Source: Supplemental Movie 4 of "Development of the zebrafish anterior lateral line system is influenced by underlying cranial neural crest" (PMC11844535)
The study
The authors film living zebrafish embryos to follow the lateral line system of the head, whose sense organs (neuromasts) detect water movement, and the cranial neural crest, and test whether one affects the other.

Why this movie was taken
It is part of the description of normal development, apparently with no ablating drug. The embryo is Tg(cldnB:GFP;sox10:NTRmCherry). Yellow is cldnB:GFP, marking membranes of lateral line cells, other placodes and epithelia; magenta is sox10:NTRmCherry, marking neural crest cells and the otic vesicle. Single panel: light-sheet (SPIM) maximum projections of the head, lateral view, anterior left. Volumes were taken every 10 min. The caption gives 33 to 52 hours post fertilization, but 80 frames at that interval span only about 13 h, so the end time is unsure. No clock or scale bar is visible.

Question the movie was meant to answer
How do lateral line and neural crest cells change over time, and where do they lie relative to each other?

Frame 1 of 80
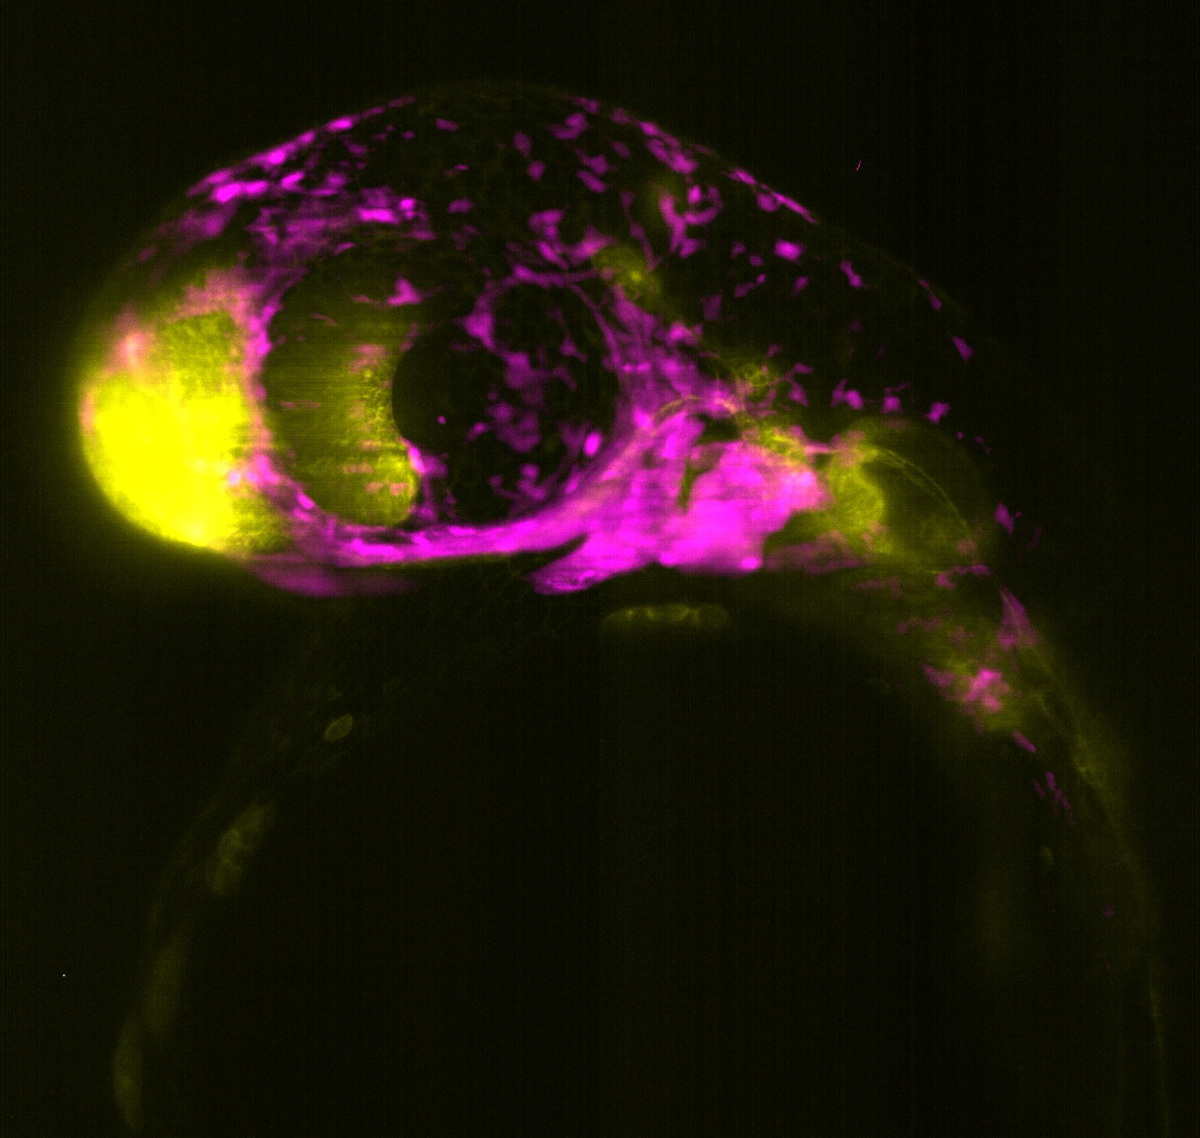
The embryo is building the anterior lateral line, which will sense water movement over the head, while cranial neural crest populates the same territory. From other work, placodes just in front of the ear produce sensory ganglia and migrating primordia, which lay down neuromasts in lines above and below the eye and along the jaw and preopercle (PMC12824826). Crest cells meanwhile form pharyngeal arch skeleton, pigment cells and glia. With no ablating drug apparently added, this movie asks how the two populations move and where they meet, though proximity alone cannot show dependence.

At about 33 hpf, crest has already reached the face. sox10:NTRmCherry cells form a continuous stream beneath the eye and dense masses in the arches between eye and ear, while separate, irregular cells, probably migratory mesenchyme or pigment precursors, lie over the brain and eye. The two lateral line branches are at different stages. The supraorbital primordium is still a compact cldnB:GFP cluster above and behind the eye, tethered to the region in front of the ear by a fine strand. The infraorbital branch is probably well advanced: a cldnB:GFP strand, broad behind the eye and thin beneath it, already runs almost to the front of the eye, largely masked by bright crest. A small round cluster beside the ear may be an early otic neuromast, which other work places near the dorsal primordium at this age (PMC12824826). A projection cannot prove contact with crest. The intense snout signal is probably olfactory placode and neighbouring epithelium.

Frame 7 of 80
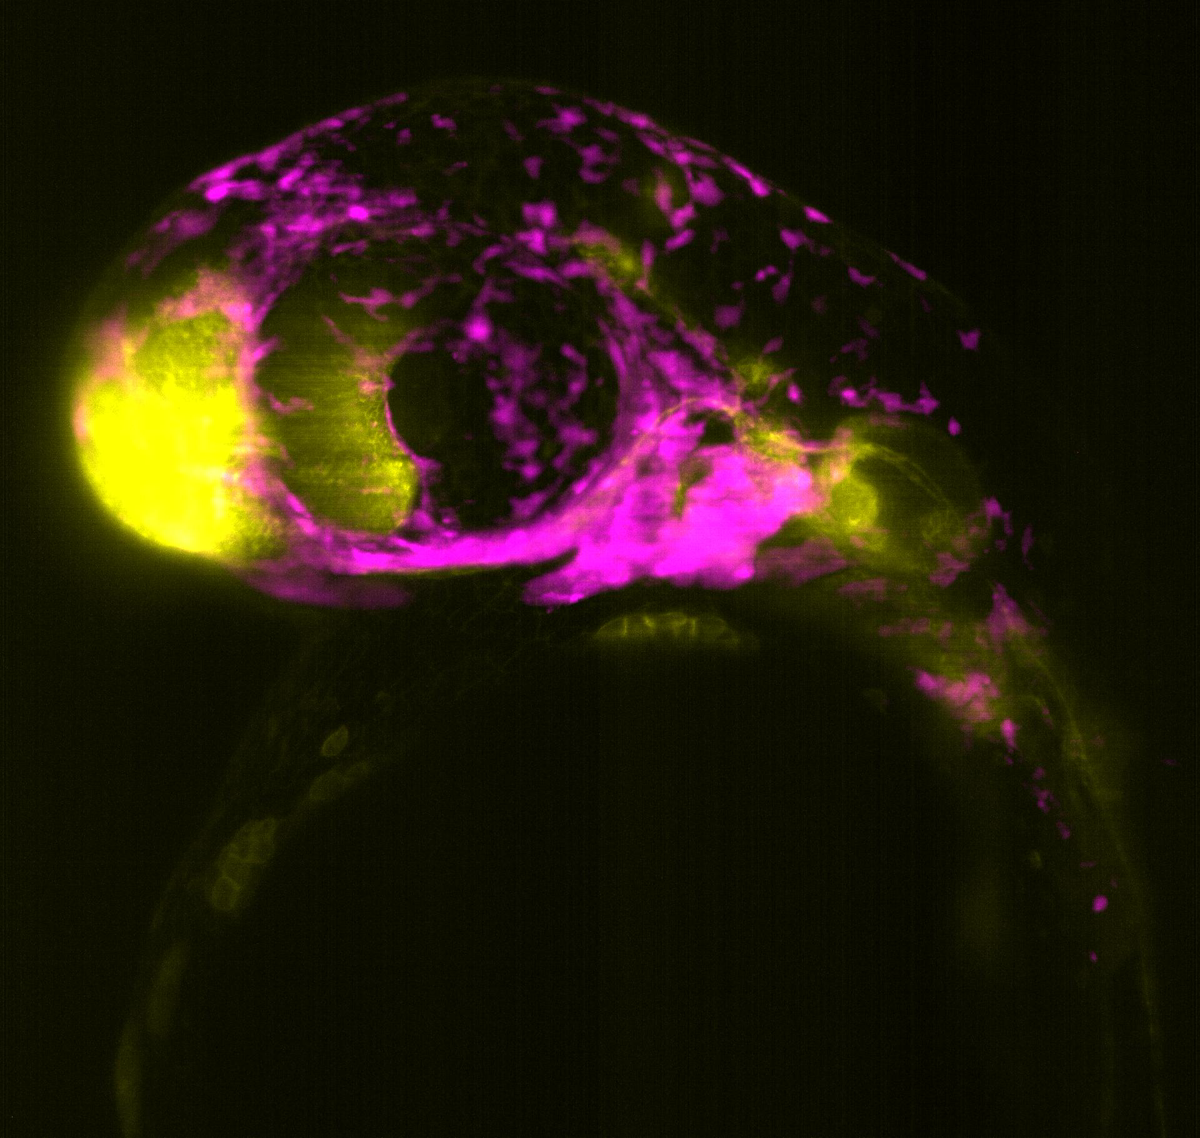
The supraorbital primordium has begun to extend forward over the eye, while crest around it keeps rearranging. Over about an hour, the compact cldnB:GFP cluster above and behind the eye stretches into a wedge: its tip edges anteriorly by roughly a twentieth of the eye's width among sox10:NTRmCherry cells along the dorsal eye margin, and its rear moves about half as far. Behind it, the thin cldnB:GFP strand runs back past the round cluster to the region in front of the ear. This fits collective migration with a tail of connected cells, though the strand could also include the lateral line nerve. The infraorbital strand already lies beneath the whole eye and keeps its layout, so it is the further extended branch even though the supraorbital one is visibly moving.

Crest shows two behaviours. The arch masses and stream beneath the eye largely keep their layout, whereas individual cells over the eye shift and change shape, and some now line the lens margin, probably as periocular mesenchyme. Scattered cells behind the ear also move, probably including pigment precursors. The primordium thus advances through territory crest already occupies, but whether crest guides it remains untested here.

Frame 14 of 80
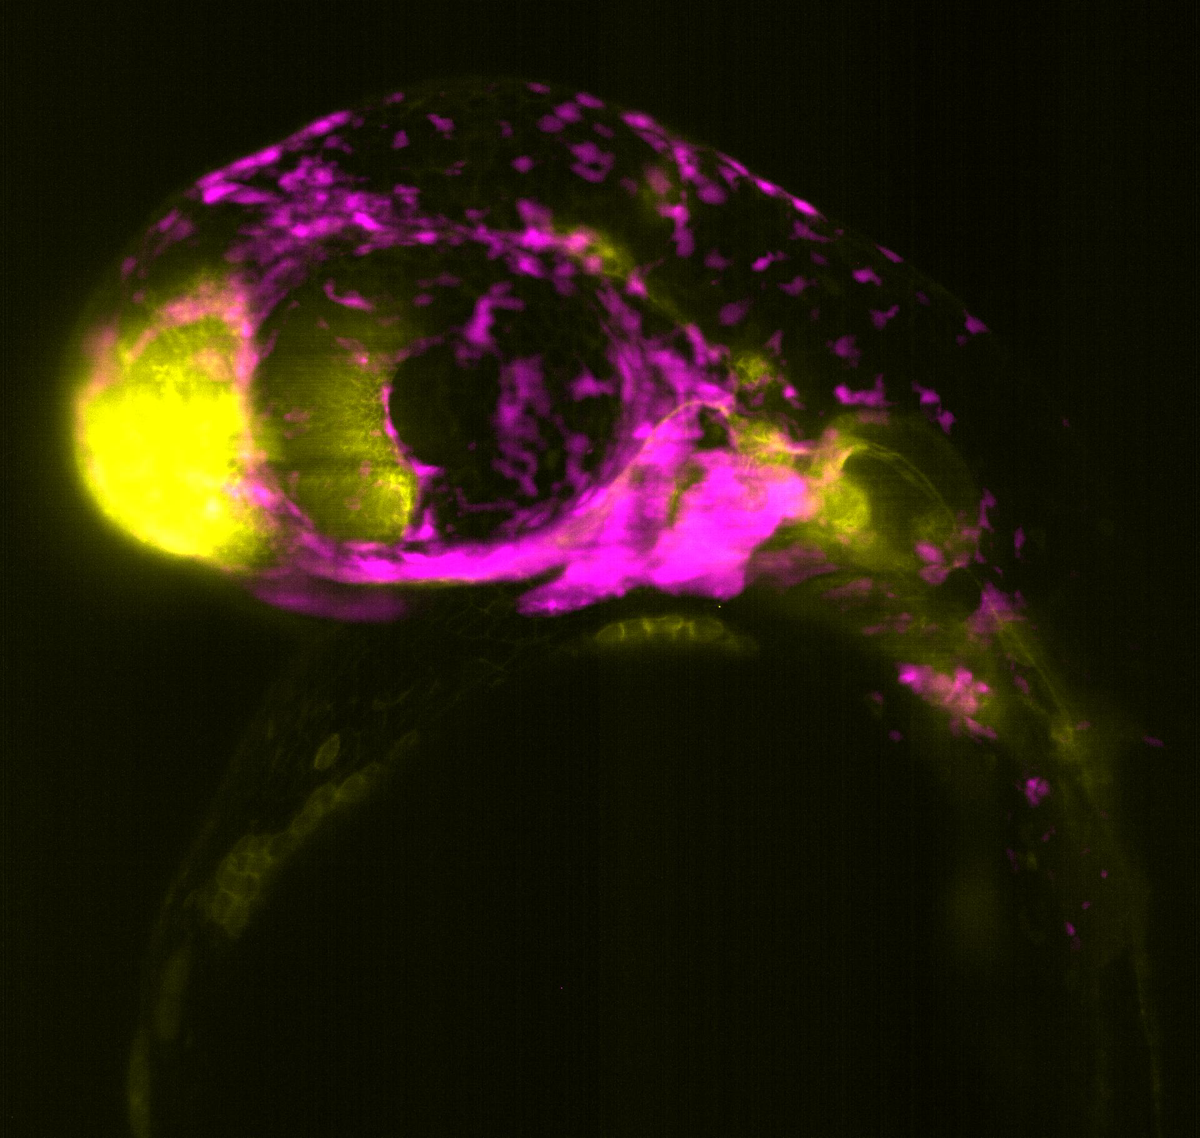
The supraorbital primordium keeps migrating forward at a steady, slightly quicker pace, while the crest ahead of it reorganises. Over about 70 minutes the cldnB:GFP front gains roughly 8% of the eye's width along the dorsal eye rim and its rear follows by nearly as much, still joined to a thin trailing strand, while the round cluster nearer the ear barely shifts. This fits collective migration rather than whole-head drift. In front of its tip, scattered sox10:NTRmCherry cells have drawn into a nearly continuous band along the rim. The primordium therefore borders an increasingly aligned crest path, which could offer substrate or signals, or both tissues may simply follow the same eye edge.

Crest cells over the eye keep changing shape and position, with many now elongated or joined in short chains, probably as periocular mesenchyme or pigment precursors spread. The arch masses remain largely settled. The infraorbital strand beneath the eye still spans its length, and the front of its broad part at the lower rear of the eye grows brighter, so cells there may be starting to gather.

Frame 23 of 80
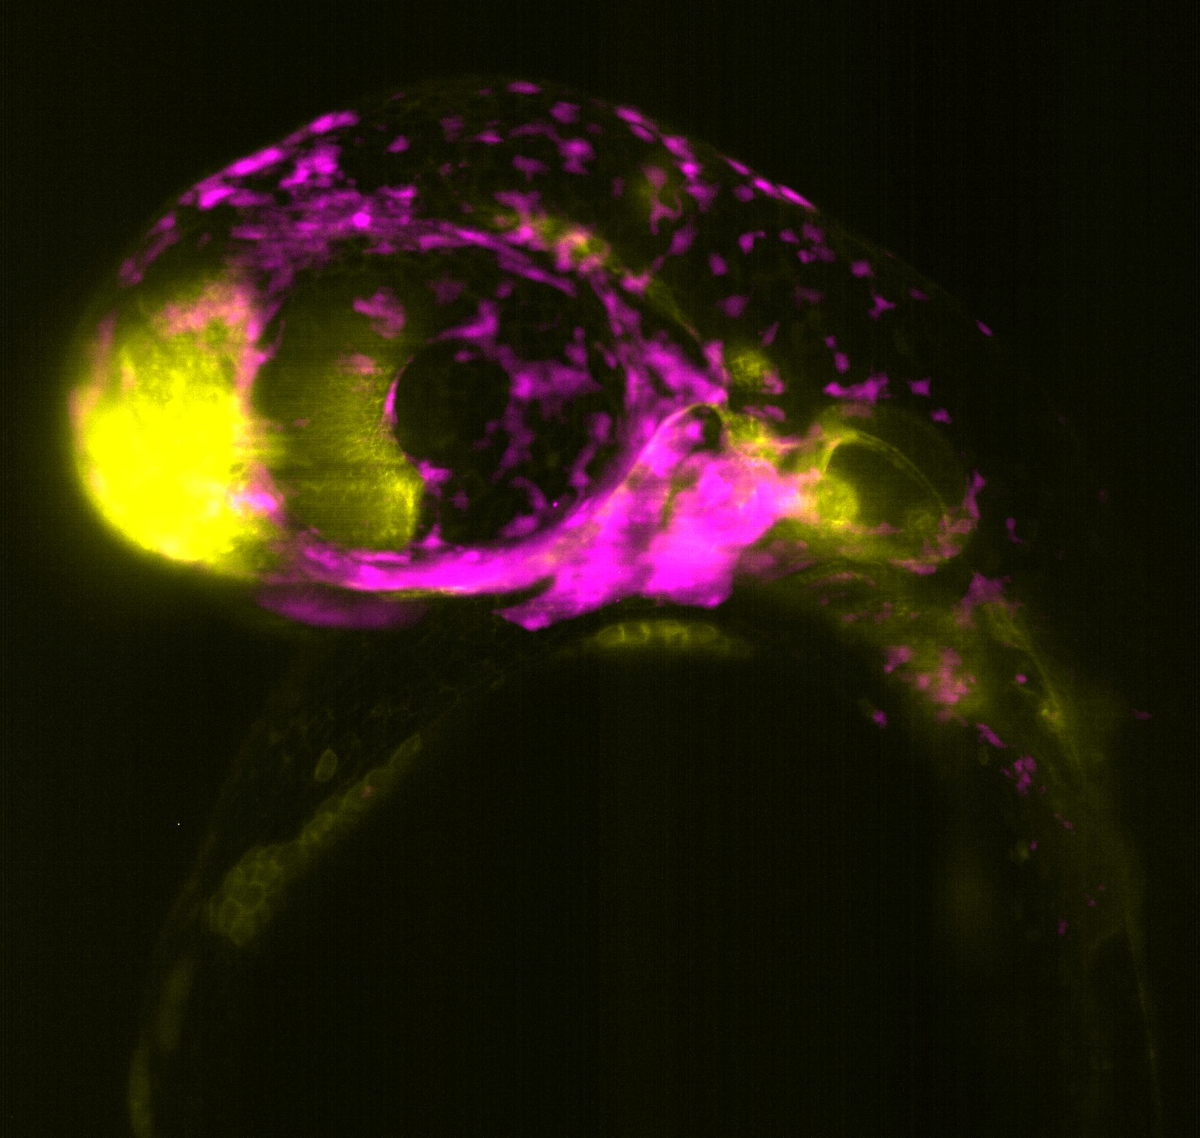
The supraorbital primordium speeds up and lengthens forward along the dorsal eye rim rather than moving as a compact clump. Over about 90 minutes its front gains about 15% of the eye's width while its rear gains about half that, so its cldnB:GFP cells spread into a longer, uneven file with a faint leading end. The strand behind draws out, passing in front of the round cluster near the ear to meet the top of the infraorbital strand. Collective migration with cells left connected behind the front would explain this, with nerve possibly contributing to the strand. Crest cells overlap the file, and just beneath it the sox10:NTRmCherry band tightens into smooth, aligned streaks, so the two tissues continue to share a route, perhaps at different depths.

Crest cells over the eye link into a branched network, probably by extending protrusions, and a compact crest group behind and below the ear loosens into scattered cells, suggesting dispersal. The infraorbital branch also changes: the blunt front of its broad part edges forward around the lower rear rim of the eye and carries a bright bead of cldnB:GFP, while its thin forward part brightens beneath the eye. Its cells are probably rearranging along a path already laid down.

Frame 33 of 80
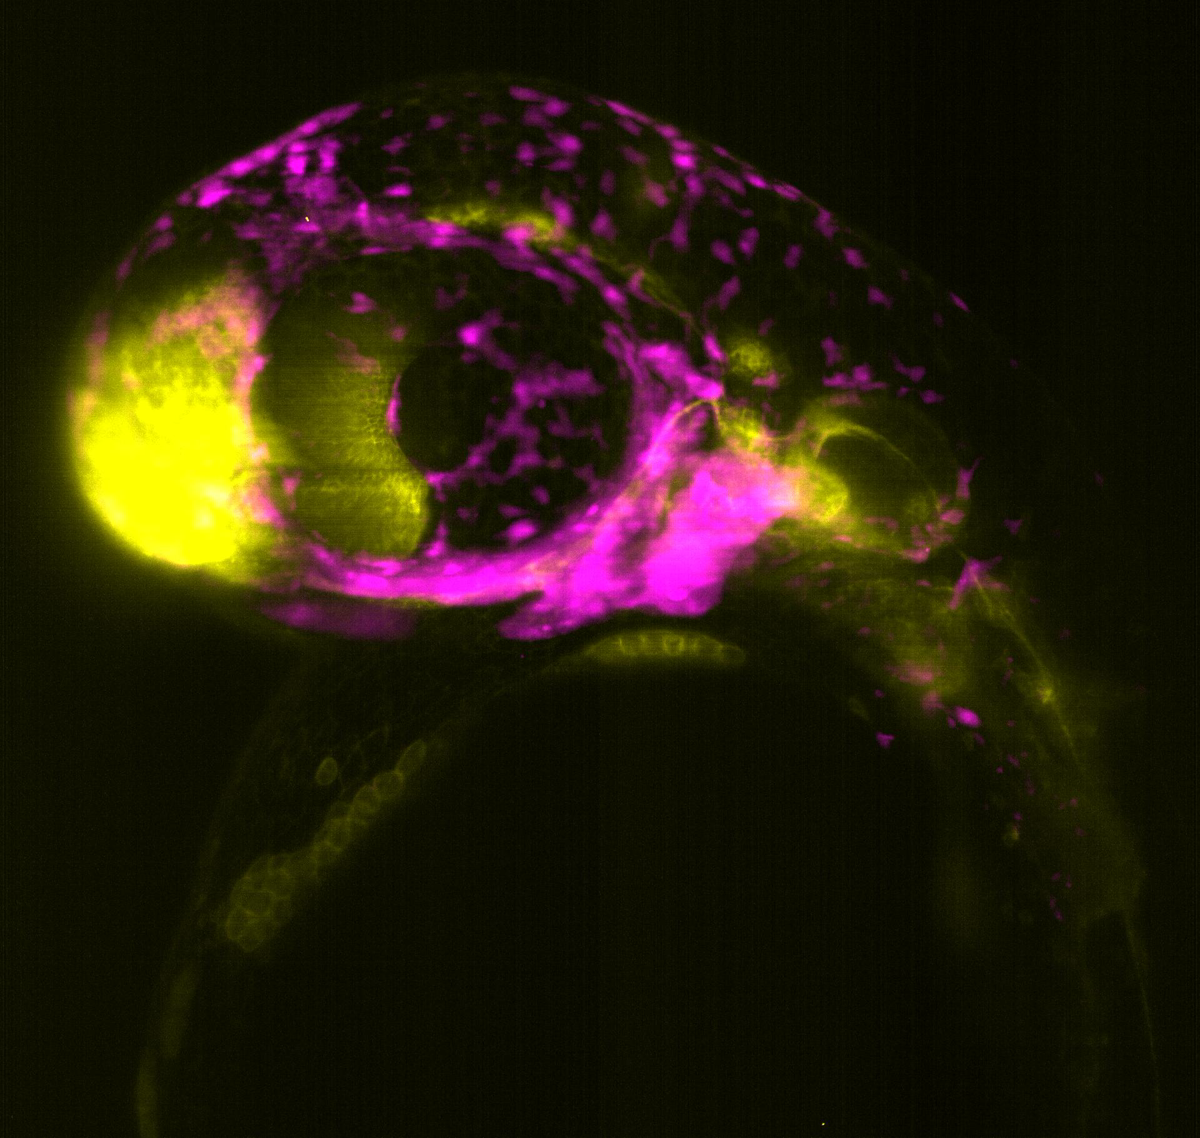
The supraorbital primordium keeps migrating forward along the dorsal eye rim, now as a more coherent file and at its fastest so far. Over about 100 minutes its cldnB:GFP front advances by roughly a fifth of the eye's width, and the faint leading end becomes a distinct elongated group. Its rear also moves forward, about half as far, so the body both translocates and stretches, while the strand behind it lengthens. A faint thickening in that strand may be cells left behind, but no neuromast is recognisable yet.

Crest beneath the primordium changes from smooth streaks into a more beaded row of cells, and fewer crest cells overlap the file. They may be moving aside or to another depth, so the shared route is not a fixed track. Crest over the eye keeps remodelling its network, and the group behind the ear thins further. Within the crest stream, the infraorbital bead enlarges into a brighter cldnB:GFP cluster at the lower rear of the eye and shifts slightly forward, probably because cells are gathering there, while the thin strand still runs on ahead of it.

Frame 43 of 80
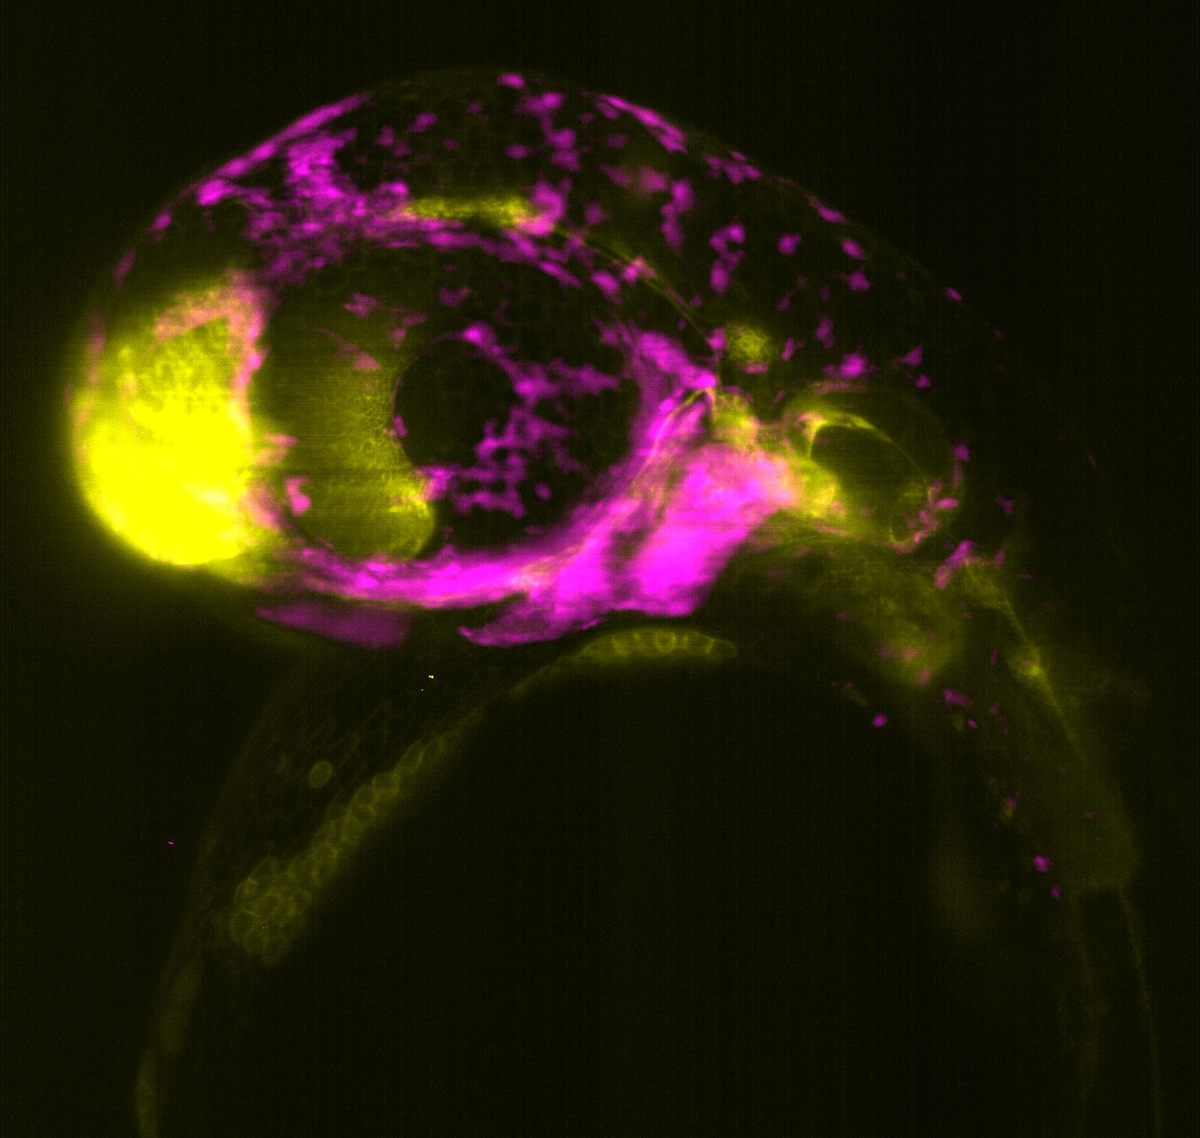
The supraorbital primordium keeps migrating forward along the dorsal eye rim, but more slowly. Its cldnB:GFP front gains about a tenth of the eye's width in about 100 minutes, half the previous pace, and its rear advances nearly as far, so the cells are translocating together. The body already has two parts, an elongated leading group and a brighter rear, joined by a broad bridge. The thickening in the strand behind persists and holds its place as the primordium moves away, which supports cells being left there; beside it the strand begins to resolve into two fine lines. Still no neuromast is recognisable. The tip now borders dense crest at the front of the eye and other crest gathers at its rear, but whether crest slows the group is untested.

The lower arch crest sends its tip forward beneath the eye stream, probably as the mandibular part of the first arch grows out. Crest over the eye draws into a more connected network. The infraorbital cluster within the crest brightens at the lower rear of the eye. Inside the otic vesicle, the cldnB:GFP arch that already spanned it thickens, though whether this is canal tissue is unclear.

